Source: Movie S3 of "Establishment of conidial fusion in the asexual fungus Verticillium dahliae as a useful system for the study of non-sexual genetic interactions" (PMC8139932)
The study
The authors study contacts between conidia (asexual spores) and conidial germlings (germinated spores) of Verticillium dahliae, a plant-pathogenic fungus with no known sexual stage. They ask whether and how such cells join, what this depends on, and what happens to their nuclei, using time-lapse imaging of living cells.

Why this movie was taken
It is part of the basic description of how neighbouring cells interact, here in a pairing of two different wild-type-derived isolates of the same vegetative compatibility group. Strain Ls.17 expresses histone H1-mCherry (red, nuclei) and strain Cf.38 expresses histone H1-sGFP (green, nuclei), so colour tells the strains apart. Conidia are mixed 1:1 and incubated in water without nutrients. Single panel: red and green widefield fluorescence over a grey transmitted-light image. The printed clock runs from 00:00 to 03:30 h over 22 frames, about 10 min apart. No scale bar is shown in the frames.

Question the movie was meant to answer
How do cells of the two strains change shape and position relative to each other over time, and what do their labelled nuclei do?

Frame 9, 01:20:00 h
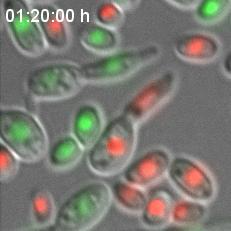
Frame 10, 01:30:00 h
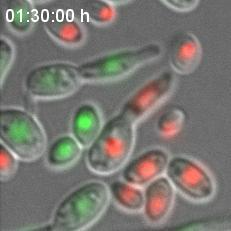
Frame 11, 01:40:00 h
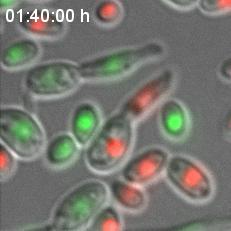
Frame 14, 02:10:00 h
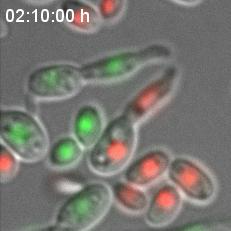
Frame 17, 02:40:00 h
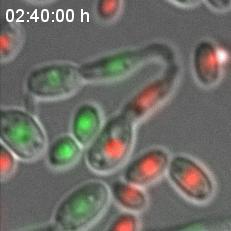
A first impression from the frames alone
The Cf.38 turn and the restart of Ls.17 growth begin at about the same time, at close range. Seen: the Cf.38 tube grows along its own axis until about 01:40 while the Ls.17 tip is nearly still. Between about 01:50 and 02:10 the Cf.38 tip curves toward the Ls.17 tip and the Ls.17 tip starts to draw out. Contact follows at 02:30. Inference: the two changes look coupled, as if a short-range exchange starts only once the tips are within a small distance. The early Cf.38 growth may then be undirected searching, followed by mutual homing. Two-way signalling between tips is known in other ascomycetes. One pair cannot exclude coincidence.

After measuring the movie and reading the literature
Both fungal tips change behaviour just before meeting
In one filmed pair of Verticillium germ tubes, one tube began to bend and slow when about 3 micrometres from the other, and within about 10-20 minutes the stalled other tube resumed growing toward it; a second filmed pair shows a similar two-sided response, but whether closeness causes it is untested.

What could not be tested comes first: no partnerless control at this resolution, no mutant, no signalling reporter and no sampling finer than 10 min here. That the two tips influence each other is therefore inferred.

Two Verticillium dahliae germ tubes of different strains approach and join tip to tip. The first reader proposed that the turn of one (Cf.38) and renewed growth of the other (Ls.17) begin together at close range. In this one pair the pixels largely bear that out, with earlier timing. After drift correction, the Ls.17 tip grew early, stood still over frames 5-10 (SD 0.16 px) and restarted at frame 10.7, about 01:37 on the movie clock. The Cf.38 outer tube pointed slightly away until frame 8 and reached +14 degrees toward its partner by frame 13; the swing began at frames 9-10. It also slowed by about 40%. The gap was about 3.0 um at the turn and 2.8 um at the restart, with a scale matched by eye. The turn leads by one or two frames, barely resolved; a second angle estimate was noisy.

Other movies: 2 of 5 opened show a similar response. In S2 the incoming tube bends over frames 7-9 while the opposite wall starts to bulge at frames 8-9, at a gap of about 2.7 um, and a control site stays flat. In S4 the partner bulges before contact, by eye. S5 and S6 start too late. S1 speaks against a simple distance trigger: a short tube sat close to its neighbour for about 200 min before joining, and another branch paused for hours and resumed with no evident partner. Tubes also meander.

The best reading is mutual homing at short range, about 65% for this pair. Coincidence, or cells becoming ready at a given time, remain open. Early 'undirected searching' is not shown.

The source paper uses this movie as its example of mutual homing and describes a peg induced shortly before fusion; Fig. 3 shows it. I found no tip tracks, pause, restart or gap in the passages read; supplementary files 2-4 were not opened. Fig. 3b time labels conflict with the movie clock, so rates are provisional. The nearest paper opened, on Fusarium, reports two-sided homing in 80% of 46 cases at up to about 8 um. What is left as new is the timing and gap of the paired changes in one pair, with one comparable peg case: a quantified example of known behaviour.

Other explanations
1. One-way sequence (about 30%, overlaps the main reading): Cf.38 senses first and turns; Ls.17 then responds to the nearer tip. For: the turn (frames 9-10) precedes the restart (10.7). Against: the lead is only 1-2 frames, barely resolved at 10 min.

2. Coincidence of intrinsic growth pauses and meandering (about 30%). For: wavy CAT in S4; an S1 branch with no evident partner is nearly still for hours and then grows away, so pause and restart occur alone; no partnerless rate is known. Against: the turn is toward the partner, ends tip to tip, and S2 shows a similar paired response.

3. Time-gated competence rather than distance (about 25%, overlaps 2): cells become ready to fuse at some time, whatever the gap. For: the S1 pair that sat close for about 200 min before joining. Against: nothing measured excludes it.

4. Tracking, drift or focus artefact (<5%): drift under 2 px, plateau SD 0.16 px, movement visible by eye and in kymographs. Covered frames (1-3, 8) do not fall on the change.

5. Nudge by drifting conidia (<5%): conidia lie by the Ls.17 cell at frames 1-3, 6, 8, 11 and 12. Frames 11-12 coincide with the restart, which counts slightly for this; but earlier visits (6, 8) moved nothing and growth continued in frames 13-16 without one.

6. Local depletion slowing Cf.38 (about 10%): explains the slowing, not the Ls.17 restart.

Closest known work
Nearest: PMC5937734 (Fusarium oxysporum CAT imaging; opened). Both CATs grow toward each other in 80% of 46 cases; the two CATs grew unequally in 9 of 15; maximum distance for positive tropism about 8 um, and it cites about 15 um for Neurospora. Same: two-sided homing at micrometre range with unequal partners. What is left as new: the timing of a turn, a slowing and a partner's restart in one V. dahliae pair, and their gap.

PMC8139932 (source; opened): same pair, described as mutual homing, and a peg induced shortly before fusion; no kinetics or distance in the passages read.

PMC10522335 (Arthrobotrys flagrans; opened): single tips oscillate alone and shift to an anti-phase dialogue when partners are near (typical distance taken as about 10 um). Differs: signalling reporters in hyphae.

PMC13075794 (Neurospora EOP-1; opened): cell-autonomous oscillation becomes coordinated when a second germling is close. Differs: organism and readout.

PMC6455062 (review; opened): mutual chemotropic growth is general.

PMC8385987 (V. dahliae follow-up; opened by keyword): discusses chemotropic attraction, no onset kinetics in the passages found.

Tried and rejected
Threshold tip finding for Cf.38 at higher thresholds failed (it locked on the cell interior) and was replaced by sustained-edge tracking. The first angle estimate was noisy and partly disagreed before frame 9; the midline between the two bright halos was used instead. Frames 1-3 and 8 were set aside because conidia cover a tip. S1 was examined by eye for coupled turns and gave none; its close pair counts against a pure distance trigger. S2 registration shifts reach 6.7 px, but a control site on the same wall stays within 0.5 px. S4 gaps were not converted to micrometres (no scale bar found). A shared threshold distance was considered and dropped as a claim: two pairs only. S7 was not opened.

